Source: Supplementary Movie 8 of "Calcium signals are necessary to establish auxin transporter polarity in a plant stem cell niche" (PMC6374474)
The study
The authors work on the shoot apical meristem (SAM) of Arabidopsis inflorescences. They disturb it mechanically or with chemicals and film cytoplasmic calcium, the auxin transporter PIN1 and microtubules.

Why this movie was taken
It repeats a mechanical perturbation test with a second calcium sensor and a different way of wounding. A dissected SAM expresses GCaMP6f (green, brighter when cytoplasmic calcium rises). No inhibitor is mentioned. Cells at the centre of the optical section are ablated with a single 800 nm multiphoton laser pulse (100 ms to 2 s). It is one panel, a single transverse confocal section. The methods give five frames before ablation and 100 after, one per 0.7 s (about 73 s). The printed clock instead runs from 0 to 1 min 44 s, as if frames were 1 s apart, so the true timing is unsure. The rainbow bar marks time, not calcium level. Scale bar 50 µm.

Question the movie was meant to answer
Does the GCaMP6f signal change after laser ablation, and if so where and when?

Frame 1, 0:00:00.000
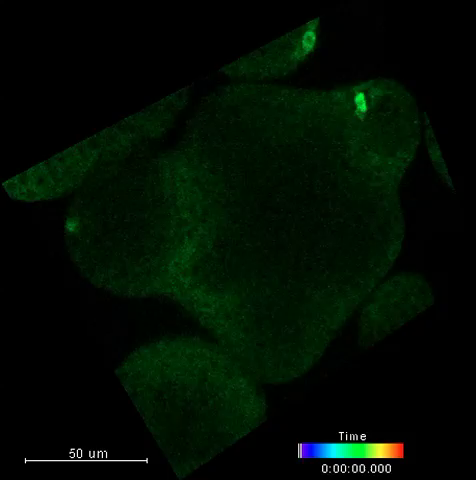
The shoot apical meristem is a dome of small, dividing cells that keeps a stem cell pool at its centre and produces flower primordia on its flanks. Here the section cuts across the dome, with primordia bulging from its sides and separate, probably older, floral buds around it. Plant cells normally hold cytoplasmic calcium near 100 nM by pumping it into the wall, vacuole and ER, so opening channels can raise it within seconds. GCaMP6f brightens when calcium binds its calmodulin domain. The laser will kill a few central cells, releasing their turgor and contents and changing the load on their neighbours. The test is whether surviving cells raise calcium, and how far that response travels.

For now the tissue looks at rest: GCaMP6f is dim across the dome, with no wave and no visible wound. Three isolated cells are already bright, one in a primordium beside the dome, one at the edge of the opposite primordium and one in a neighbouring bud. They are probably firing spontaneously or were stressed by dissection, though high sensor expression is possible. The faintly brighter boundary beside one primordium may reflect less overlying tissue or more sensor, so the dark centre need not mean lower calcium.

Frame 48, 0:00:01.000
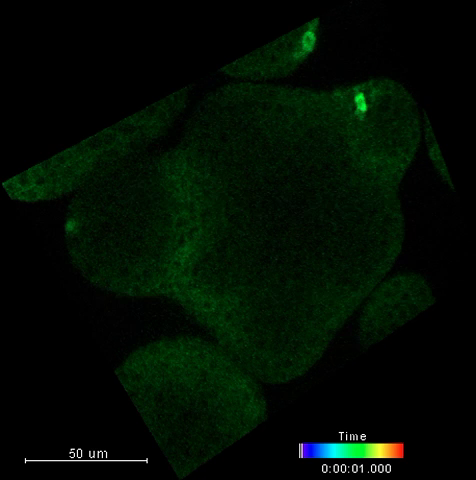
The meristem is still at its resting calcium level: over this step (1 s on the clock, perhaps 0.7 s in reality) no cell in the dome or primordia clearly brightens, and the centre shows no wound. This fits the planned pre-ablation baseline, so it shows how steady GCaMP6f is before the pulse.

The three bright cells stay bright and their neighbours stay dim. Whatever is happening in them is not spreading at this timescale. A brief calcium spike could still last this long, so one interval cannot separate a slow transient from sustained calcium in a stressed cell or from high sensor expression.

In the boundary cells, and most clearly in the bright bud cell, the signal forms a rim around a dark interior. The sensor is therefore probably in a thin layer of cytoplasm around a nucleus or vacuole that holds little of it, so later changes should mainly report cytoplasmic calcium.

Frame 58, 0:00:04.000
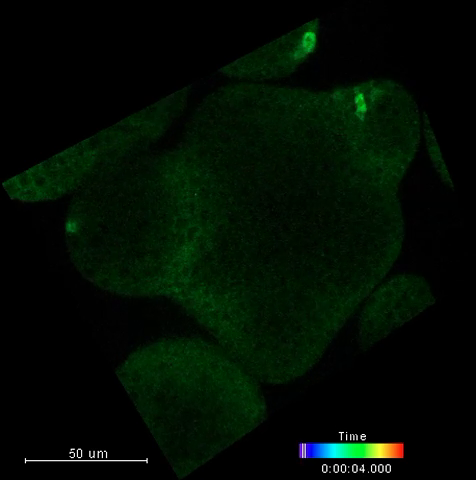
The meristem is still at rest: no cell in the dome shows a calcium rise, and the centre has no wound. If the clock counts one second per frame, this is the fifth frame and so probably the last before the pulse. GCaMP6f stays dim across the dome and steady along the primordium boundary, within about 1%, so imaging alone is not setting off a calcium rise there.

The isolated bright cells are less constant than they first seemed. The signal in the primordium dims by about 20%, while the bright bud cell rises by about 15% and the small cell at the edge of the opposite primordium changes little. Changes in opposite directions suggest independent calcium changes in single cells, which would argue against high sensor expression as the only cause. A small focus shift is also possible, since cell outlines sharpen in places. None of these changes spreads into a wave, so a coordinated response after the pulse should stand out from this background.

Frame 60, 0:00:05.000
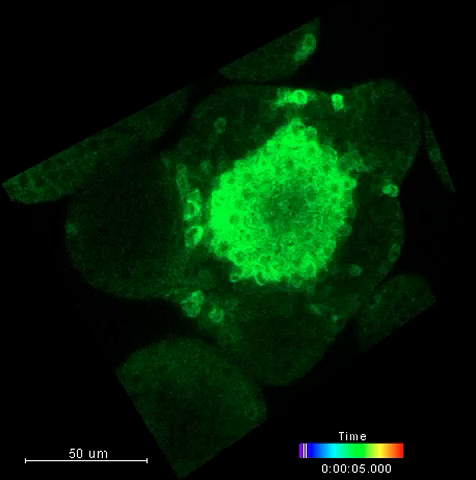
The laser pulse has evidently been fired: within one clock step, the dome switches from rest to a large calcium rise. GCaMP6f brightens in a patch about 60 µm across, far more cells than the pulse was aimed at, so most responders are probably living neighbours. Bright rims around dark interiors place the rise in their cytoplasm. Loss of turgor in killed cells could open stretch-activated channels nearby, while leaked contents could open ligand-gated ones. With roughly 30 µm covered between frames and an uncertain pulse length, these routes cannot be separated.

The patch ends abruptly at individual cells, suggesting a threshold response. Single cells and small clusters beyond it also light up, especially at primordium boundaries, perhaps because they are more sensitive or linked out of plane. The dimmer centre need not be the damaged site: it was already the dimmest part of the dome at rest, probably because that tissue lies deeper or holds less sensor.

The bright signal in the primordium has gone dark, and the other two isolated bright cells lose about a quarter to a third of their signal at the same moment. This favours real calcium falls over high sensor expression alone, but such falls in separate organs at once may mean that the unrecorded gap around the pulse was longer than one step.

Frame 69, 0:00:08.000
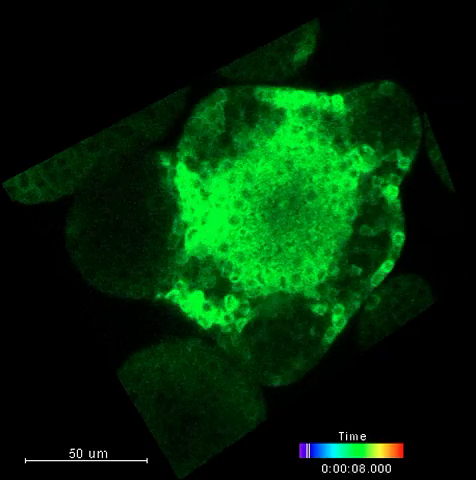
The calcium response is still spreading, but more slowly and unevenly. The central patch gains roughly 5 to 10 µm on some sides in three clock seconds, after covering about 30 µm in one step. Such slowing would fit a signal that weakens as it travels, such as leaked contents diffusing through the walls; slowing of local wound-triggered calcium waves elsewhere in Arabidopsis was read this way (PMC9586480). A relay in which each cell's calcium rise fully triggers the next would tend to keep its speed, so it is less favoured, although the unknown pulse length leaves the first speed uncertain.

Boundary cells also recruit neighbours: single cells grow into clusters, and those beside one large primordium fuse with the patch. Cells along the opposite dome margin brighten too, while tissue between them and the patch stays dim. The signal may therefore reach the margin through layers outside this section, although uneven sensitivity could also produce these gaps.

Most primordium interiors remain dim, so the boundary may limit spread, or those cells may respond later. The dome centre remains bright, so calcium has not been cleared there, and no wound is resolved. The bright bud cell fades, probably independently.

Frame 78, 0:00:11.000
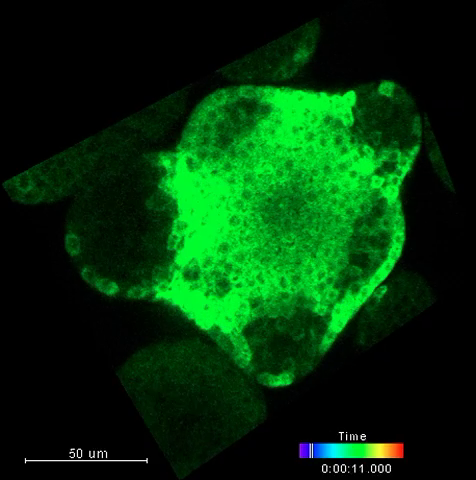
The calcium response has become nearly continuous across the dome and is entering the primordia along their edges. The central patch merges with the boundary clusters as the cells between them brighten, though a few stay dark among responding neighbours, so sensitivity differs from cell to cell. The scattered cells along the opposite margin join into an unbroken band.

Beside the dome, the large primordium lights single edge cells, first near its base and then about 40 µm from it within three clock seconds, while most of its interior stays dim. This weakens my idea that the boundary limits spread: it does not stop the response in what is probably the epidermis. Pressure changes or a diffusing wound signal could trigger such separated cells, as could a relay through other planes. Two other primordia also light cells at their tips before any bright path in this section reaches them.

Separate buds mostly stay dim, but the lower-flank bud, which lies closest to the dome, is starting to light a cell on its facing edge. A gap in this section therefore may not block the signal, though the bud joins the meristem below. Dome cells keep their calcium raised, with no recovery yet.

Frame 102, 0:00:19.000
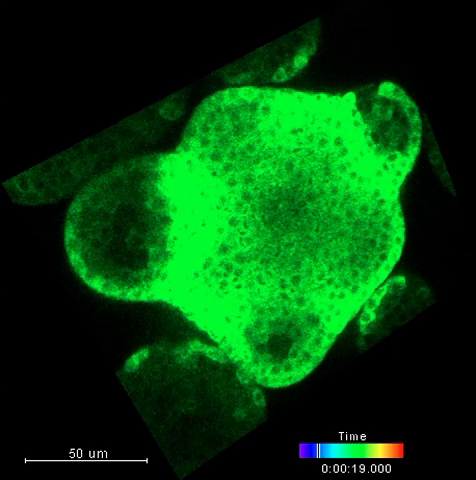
The calcium response now takes in almost the whole dome and is closing over the primordia from the outside in. The last dark dome cells join within about two to four clock seconds, so they were late responders rather than unable to respond. In the large primordium, the scattered edge cells link into a continuous rim, then a weaker rise spreads inward. In the primordium at the lower flank, the dark interior shrinks to a small core. The outer layers probably carry the signal faster or are more sensitive, although deeper tissue also appears dimmer.

Separate buds now respond in turn. The lower-flank bud gains cells along its edge from about 12 to 13 s and the large lower bud from about 14 s, mainly on the sides facing the meristem. A relay through the shared stem below, a diffusing signal crossing the narrow gaps, or pressure from contact could each do this.

Dome calcium shows no recovery some 14 clock seconds after the pulse, though saturated boundary signal could hide small changes.

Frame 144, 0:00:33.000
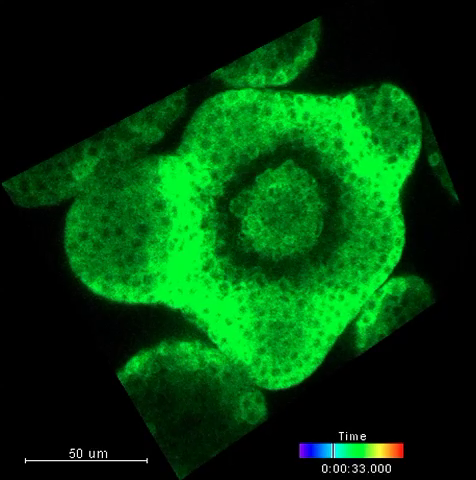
The dome is starting to clear its calcium, and it does so in a ring. About 18 to 21 clock seconds after the pulse, GCaMP6f falls in a band that appears first on the upper side, closes within a few seconds and then darkens. Its outer diameter, about 55 to 60 µm, roughly matches the first responding patch, so early responders may recover early as pumps outpace influx.

Inside it, an island about 38 µm across stays bright with a sharp, cell-scalloped edge. These cells may be leaking calcium through damaged membranes or still receiving a wound signal, although the island exceeds the intended target. Tissue sinking or shifting around the wound could contribute to the ring, but the surrounding cells keep their positions.

Meanwhile the wave still advances outward: primordium interiors fill in, and buds brighten inward from their edges. The boundaries stay brightest, but individual cells now re-emerge there as saturation eases, suggesting an early decline.

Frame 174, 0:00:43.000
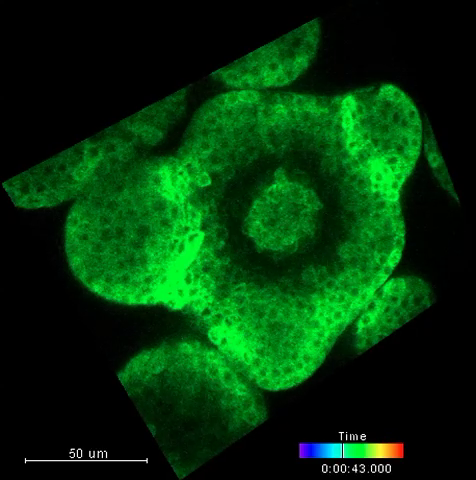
The meristem is now clearing calcium across most of the dome, while its more distant tissues are still responding. GCaMP6f falls gradually outside the ring, so the ring's outer edge blurs outward. This fits earlier responders recovering earlier as pumps outpace influx.

The ring also eats into the island, which shrinks from about 38 to 30 µm as cells at its rim dim one by one. One rim cell fades within about five clock seconds, while another is left jutting out. These rim cells are probably alive and recovering late, which weakens my membrane-leak idea for them, although losing sensor from dying cells would look similar. The island's core stays raised.

The boundaries lose their saturated bands, leaving elongated cells and clusters bright beside dimmed neighbours, so cells also differ in when they recover. The primordium interiors have stopped rising: they reach their peak at about 32 to 36 s and have begun to dip by the end. Meanwhile the buds keep filling inward from their edges. Calcium elevation is therefore moving outward as a pulse, with recovery trailing its front.

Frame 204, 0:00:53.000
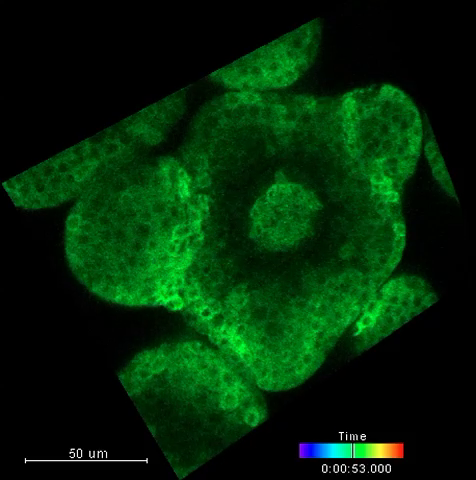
The dome is now mostly clearing its calcium, while the central island holds out. GCaMP6f falls gradually out to the dome flanks, so the recovered ring loses its distinct outer edge and begins to merge with the dimming tissue around it. Boundary cells dim too, resolving into separate rims of cytoplasm, but they remain among the brightest cells. One isolated cell in the dimmed flank stands out late, either recovering slowly or firing again.

The island shrinks only from about 30 to 28 µm, much more slowly than before, and its core barely dims. That makes a simple delayed recovery less likely for the core. Those cells may have damaged membranes that keep admitting calcium, or may be dying with sensor still trapped inside; continued signalling is also possible.

The buds lag behind: the lower one keeps filling inward, and single cells along edges facing the meristem flare as the dome fades. The pulse is therefore still reaching, or still acting on, distant tissue.

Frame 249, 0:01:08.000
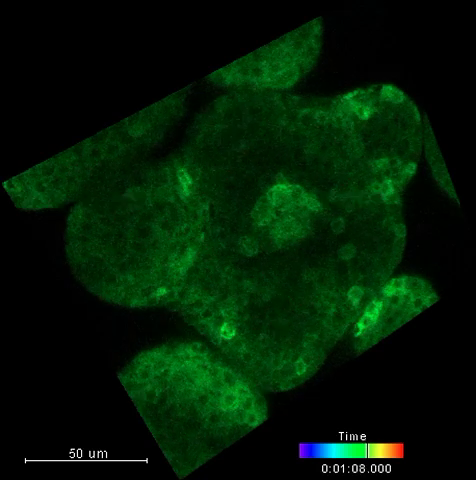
Calcium clearance has now spread from the dome into the primordia and boundaries. GCaMP6f falls steadily across them, losing about half its signal in the large primordium, and the saturated boundary bands shrink to a few cells and small clusters. Bleaching alone is unlikely, because the large lower bud is still brightening and reaches its peak only at about 1:00, while the smaller bud at the lower flank keeps bright cells along its meristem-facing edge. The other buds dim, but by a smaller share, as expected if recovery trails the front.

Single cells now light up as rims in the dimmed dome. One appears near the end in the recovered ring beside the island, another earlier on the opposite side. At least these two seem to be firing again rather than recovering late, so some cells can respond twice. A lingering wound signal or changing wall stress could prompt this, but so could a return of spontaneous activity: in an unwounded meristem from the same study, single cells spike in much this way. By contrast, the brightest boundary cell is left over from a cluster that faded around it.

The island turns patchy and loses cells mainly on its lower left, while its upper rim holds. This weakens my view that its core is uniformly damaged: some cells may be recovering, though sensor loss from dying cells would look similar.

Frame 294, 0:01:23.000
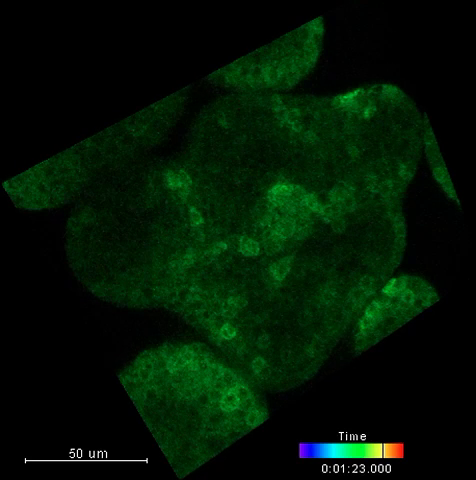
The meristem's coordinated calcium pulse is giving way to separate, unsynchronised rises in single cells. As the large primordium and boundaries clear their calcium, new cells light up beside dim neighbours. A crescent-shaped cell at the lower boundary flares for only a few seconds, and a cell on the dome flank fades within about five. The cell beside the island strengthens and persists, while a wedge-shaped cell below it rises gradually from about 1:15. This strengthens the case for repeat firing: recovered cells can respond again, each with its own duration. Lingering wound cues could drive this, but it also resembles the unwounded meristem, where single cells spike for some 10 to 25 s at scattered sites, so spontaneous activity may simply be resuming.

Some responses may still be locally coupled, because a small cluster rises on the island's right flank near the end. The island itself dims and loses cells on its left, though its upper rim holds, so its cells still differ in recovery or damage.

The bud at the lower flank now loses much of its bright edge, extending the delayed recovery outward, but the sliver of bud on the right brightens slightly, so distant tissue is not uniformly declining.

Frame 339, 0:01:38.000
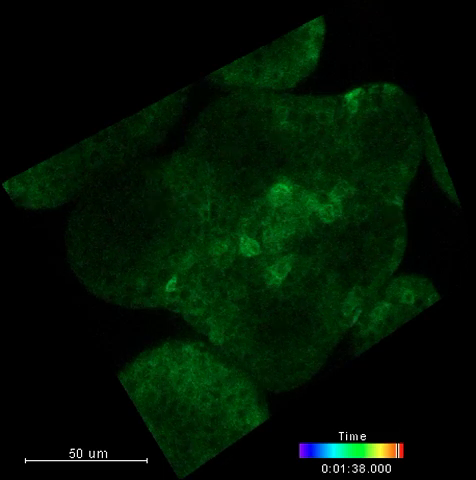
The distant buds are now clearing their calcium too, so recovery has followed the pulse almost to its outer limit. The bright meristem-facing bud edges fade, and the right-hand bud sliver dims, so its earlier brightening was short-lived.

In the meristem, single cells keep firing without restarting a wave. A ring-shaped cell on the upper flank flares for several seconds, while a crescent-shaped cell near the lower boundary lights from about 1:36. A cell at the dome edge facing the lower bud rises briefly near 1:26, returns to its surroundings' level and rises again at 1:36, so one cell can fire repeatedly about ten clock seconds apart. The cell beside the island and the wedge-shaped cell below it stay raised throughout, suggesting sustained influx or slow clearance. Left of them, one cell brightens by about 1:27, its lower neighbour joins by about 1:30, and both fade by 1:38. Signalling may therefore still pass locally, but neighbours may be refractory, the trigger too weak to spread, or each cell may be spiking on its own.

The island dims further, leaving rimmed cells at its top and right flank. Their rims suggest intact cytoplasm with lingering or renewed signalling; the fading core could be recovering or losing sensor.

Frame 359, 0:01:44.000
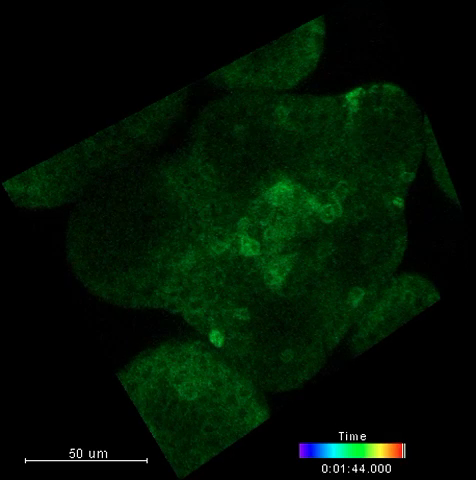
The meristem ends the movie with its coordinated pulse largely cleared but many cells still signalling on their own. The crescent-shaped cell near the lower boundary loses its calcium rise within about two clock seconds. The cell at the dome edge facing the lower bud, which had already risen near 1:26 and 1:36, fires again by 1:42, more strongly, and stays bright to the end. Fainter rims also appear in a lower primordium cell and near the right-hand boundary, with no spreading front between them, so these look like independent firings. Similar spikes occur without wounding in this tissue, so they need not be responses to the ablation.

The cell beside the island remains raised, and the neighbour above it brightens by about 1:40 and stays up, which supports limited local coupling. The wedge-shaped cell and the island's upper and right-flank cells also hold their signal, probably through continued influx or renewed release. The buds dim slightly further, with the large lower bud still well above its resting level, while the large primordium is back at its own.

GCaMP6f thus reports a fast response around the wound, outward spread and slower recovery, but no full return to rest at the centre. One ablation without an inhibitor cannot identify the carrier.

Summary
Arabidopsis meristem cells keep cytoplasmic calcium low by pumping it out or into stores, so opening channels can raise it within seconds. Before the pulse (0 to 4 s on the clock), the dome rested while a few isolated cells signalled. By 5 s, calcium had risen in a central patch about 60 µm across, far beyond the intended target, and in separate boundary cells. The rise then spread more slowly, reaching almost the whole dome by 19 s, primordium interiors by 33 s and neighbouring buds from about 11 to 14 s at their edges. Recovery began at roughly 21 to 26 s in a ring around a bright central island and then moved outward: calcium peaked at about 20 to 24 s in the outer dome, 32 to 36 s in the primordia and 40 to 60 s in the buds, probably as pumps overtook influx. Single cells later fired, one of them repeatedly, without restarting a wave, and some central cells stayed raised at 1:44. The clock advances one second per image, and its 105 images match five before and 100 after the pulse; if images were 0.7 s apart, all these times shorten by about 30%.

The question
Yes: GCaMP6f brightens strongly after ablation. The response appears between the 4 s and 5 s frames, centred on the dome, with scattered boundary cells responding at once. The 8 to 33 s frames show outward spread into primordia and buds; from about 21 s recovery follows outward, incomplete at the centre and in the large lower bud by 1:44. The movie answers whether and where clearly, but when only partly: the order is secure, while absolute times depend on the disputed clock and the first 30 µm fell between frames. The pulse and wound are not directly visible, saturation hides peak levels, and one section cannot identify the channel or carrier.

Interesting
1. Boundary cells respond ahead of the tissue between them and the patch (5 to 8 s), then stay bright longest in the meristem outside the island. They may be more mechanically sensitive or linked out of plane. The early response is clear; the cause is uncertain. Fast volumetric imaging with a ratiometric sensor could separate sensitivity, hidden paths and sensor level.

2. A ring clears first, leaving an island that shrinks unevenly (33 s to 1:44). When a pipette wounds an R-GECO1 meristem (Supplementary Movie 7), a band a few cells from the wound also clears first, from about 23 s, while cells at the wound stay raised for over a minute. The pattern is therefore not peculiar to this sensor or the laser. Island cells may be damaged, dying or still receiving wound signals; propidium iodide with a calcium-insensitive reporter would separate these.

3. Recovered tissue produces isolated firings, sometimes in neighbours (68 s to 1:44), without a second wave. One dome-edge cell rises at about 1:26, 1:36 and 1:42, so repeat firing is well supported; coupling is less sure. An unwounded GCaMP6f meristem (Supplementary Movie 4) shows similar scattered single-cell spikes, so spontaneous activity may simply be resuming. Filming the same meristem for many minutes before and after ablation would show whether wounding changes the spike rate.

